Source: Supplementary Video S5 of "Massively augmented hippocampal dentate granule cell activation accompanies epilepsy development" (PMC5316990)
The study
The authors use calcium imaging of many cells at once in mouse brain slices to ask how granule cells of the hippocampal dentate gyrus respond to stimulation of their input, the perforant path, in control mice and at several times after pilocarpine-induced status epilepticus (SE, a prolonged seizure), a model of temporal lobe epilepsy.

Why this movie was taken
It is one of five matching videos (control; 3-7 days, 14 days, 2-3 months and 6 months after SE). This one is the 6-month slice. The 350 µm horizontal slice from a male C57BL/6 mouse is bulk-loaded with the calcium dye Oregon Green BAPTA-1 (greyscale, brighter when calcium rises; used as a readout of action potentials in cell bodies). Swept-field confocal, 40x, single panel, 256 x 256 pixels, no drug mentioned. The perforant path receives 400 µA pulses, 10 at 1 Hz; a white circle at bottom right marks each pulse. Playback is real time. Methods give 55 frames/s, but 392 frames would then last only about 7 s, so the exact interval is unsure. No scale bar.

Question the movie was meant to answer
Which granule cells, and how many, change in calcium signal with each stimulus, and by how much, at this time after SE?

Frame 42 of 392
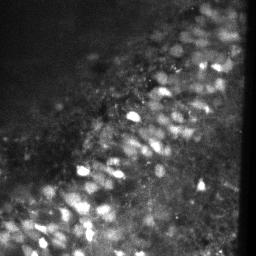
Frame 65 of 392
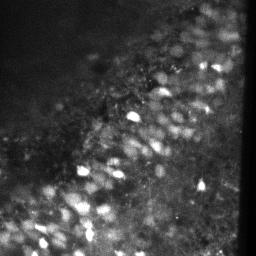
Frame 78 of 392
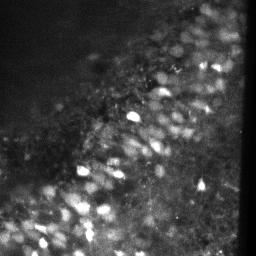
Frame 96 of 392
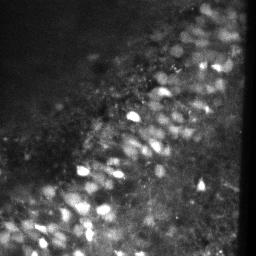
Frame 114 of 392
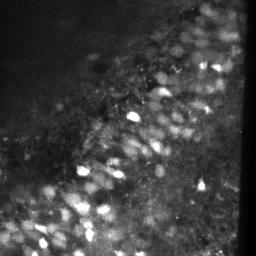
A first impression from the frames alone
Some granule cells behave like switches, responding fully to some identical volleys and not to others. Seen: these somata rise by about 14% on some pulses and only by the 2-4% shared with their surroundings on others, while neighbours do the reverse. The mid-band soma fires with volleys 1, 2, 4, 6 and 10 and misses 3, 5, 7, 8 and 9. One bright soma misses only volley 7. Opposite changes in neighbours argue against blur, focus or stimulus strength as the cause. Inference: a spike or no spike in cells close to threshold, decided by variable glutamate release, inhibition or membrane potential. A pool held this close to threshold would make the gate's output sensitive to small changes in inhibition.

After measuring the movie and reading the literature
Some granule cells answer identical pulses all-or-none
In one brain slice from an epileptic mouse, 21 of 52 responding granule cells gave a full calcium response to some of ten identical pulses and little or none to the others, which looks like ordinary hit-or-miss firing and is not peculiar to epilepsy, since the few responders in the control slice were also intermittent.

Each of ten identical perforant path volleys lights up much of the granule cell band in this 6-month slice, but not the same cells each time. The first reader's two examples hold exactly: the mid-band soma answers volleys 1, 2, 4, 6 and 10, and one bright soma misses only volley 7. In all, 21 of 52 responding somata switch, and 22 respond above 5% every time.

No electrode recorded a switching cell, so spikes are inferred. What the movie can test is whether there are two levels. Continuously varying cells of the same mean and spread would give 3-8 switching cells by the same rule and never 21 in 400 runs of each of three models. With at least two hits and two misses required, 14 cells remain against 2-5 expected. One of 210 responses falls mid-gap, where simulated cells passing the rule put 4-6%. A few of the 21, especially the seven with one odd pulse, may still be chance. Neighbours change oppositely on the same pulse, resting fluorescence is equal before hits and misses, and in two clean cells nothing soma-shaped remains on misses. Drift, focus and stimulus strength do not explain this.

The likeliest reading is spike or no spike: the authors say somatic calcium here requires a spike and measured about 11% for one at 2-3 months. A few cells with a raised low level may alternate one spike and two. Why a cell misses is untested. Hits are not detectably shared or grouped, but ten pulses cannot prove independence. The claim about sensitivity to inhibition was not tested, and the input is already maximal.

Companion movies narrow the claim. Partial responders occur in all four, but two-level switching is clear only in control S1, on three cells; S2 is mixed, and S3 and S4 do not pass. Thus it is not peculiar to epilepsy, and no trend over stages can be claimed from one slice each.

The paper's text and Figs 1-4, 6 and 7 give percent responsive, pooled amplitudes, location and latency, not reliability per pulse. The principle is known: granule cell spike probability is graded with input and raised by removing inhibition, follows EPSP slope, and responders in vivo are unreliable. New is the simultaneous picture in one epileptic slice, with a practical point: 39 cells respond at least once, 26 on an average pulse. Next: per-cell response probability across the authors' slices, with cell-attached recording and graded GABA-A block.

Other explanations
Drift, focus, bleaching or changing stimulus strength: about 1%; neighbours change in opposite directions on the same pulse.
Continuous amplitudes or noise for the group: about 2%; none of 400 runs per model reached 21, or 14 by the strict rule. Individual single-odd-pulse cells could still be chance calls.
One spike versus two as the main cause: about 9%; plausible for x208,y12 (8.3 vs 18.3%), rejected where nothing soma-shaped remains on misses.
Within the spike/no-spike account, sources that were not separated: failure of individual perforant path axons, variable release, variable inhibition, or intermittent bursts through sprouted mossy fibres, which the authors suggest for large 6-month responses. No clustering in space or time was found, which weakly disfavours bursts.
Light from neighbours: raises the low level (ring 1-10% on misses) but cannot make soma-shaped hits.

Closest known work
Nearest: PMC5103275 (opened, passages): cell-attached granule cells in rat and mouse slices, 5-10 perforant path stimuli per strength; spike probability is a sigmoid of strength, raised by gabazine or silencing interneurons. Same: probabilistic spiking to identical pulses under inhibitory control. Differs: not this chronic epilepsy model and not many cells on the same pulses.
PMC4746665 (opened, passages): spike probability against EPSP slope, E50. Same principle.
PMC12697386 (opened, passages): in vivo imaging; half of the significantly responding granule cells answer fewer than 25% of air puffs. Same: unreliable cells in a population. Differs: sensory input in vivo.
PMC12616762 (opened, passages): voltage imaging of evoked spikes, random doublets over trials. Differs: one spike versus two.
PMC5316990 (source): same data, no such analysis.
Left as new: pulse-by-pulse hit patterns of many granule cells at once in one chronically epileptic slice at maximal input; not found in my searches.

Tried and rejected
Shared fluctuation across switching cells: counts per pulse 13, 9, 10, 12, 7, 7, 7, 11, 9, 11; variance 4.2 against 3.4 shuffled, p = 0.27. Runs: p = 0.12. Neighbour coupling or competition: r = 0.21 at 10-25 px (13 pairs, may include shared light), about zero beyond. Disease specificity: rejected as shown, since S1 cells switch too. Generality across epileptic stages: my first count suggested switching in all four companions; the null test withdrew this for S3 and S4 and left S2 mixed; four of six S4 calls only lose the last pulse. Uneven pulse spacing in S5 (23-28 frames against about 27) and 16 fewer frames than the other files: frames may be lost, but rises stay locked to each circle.

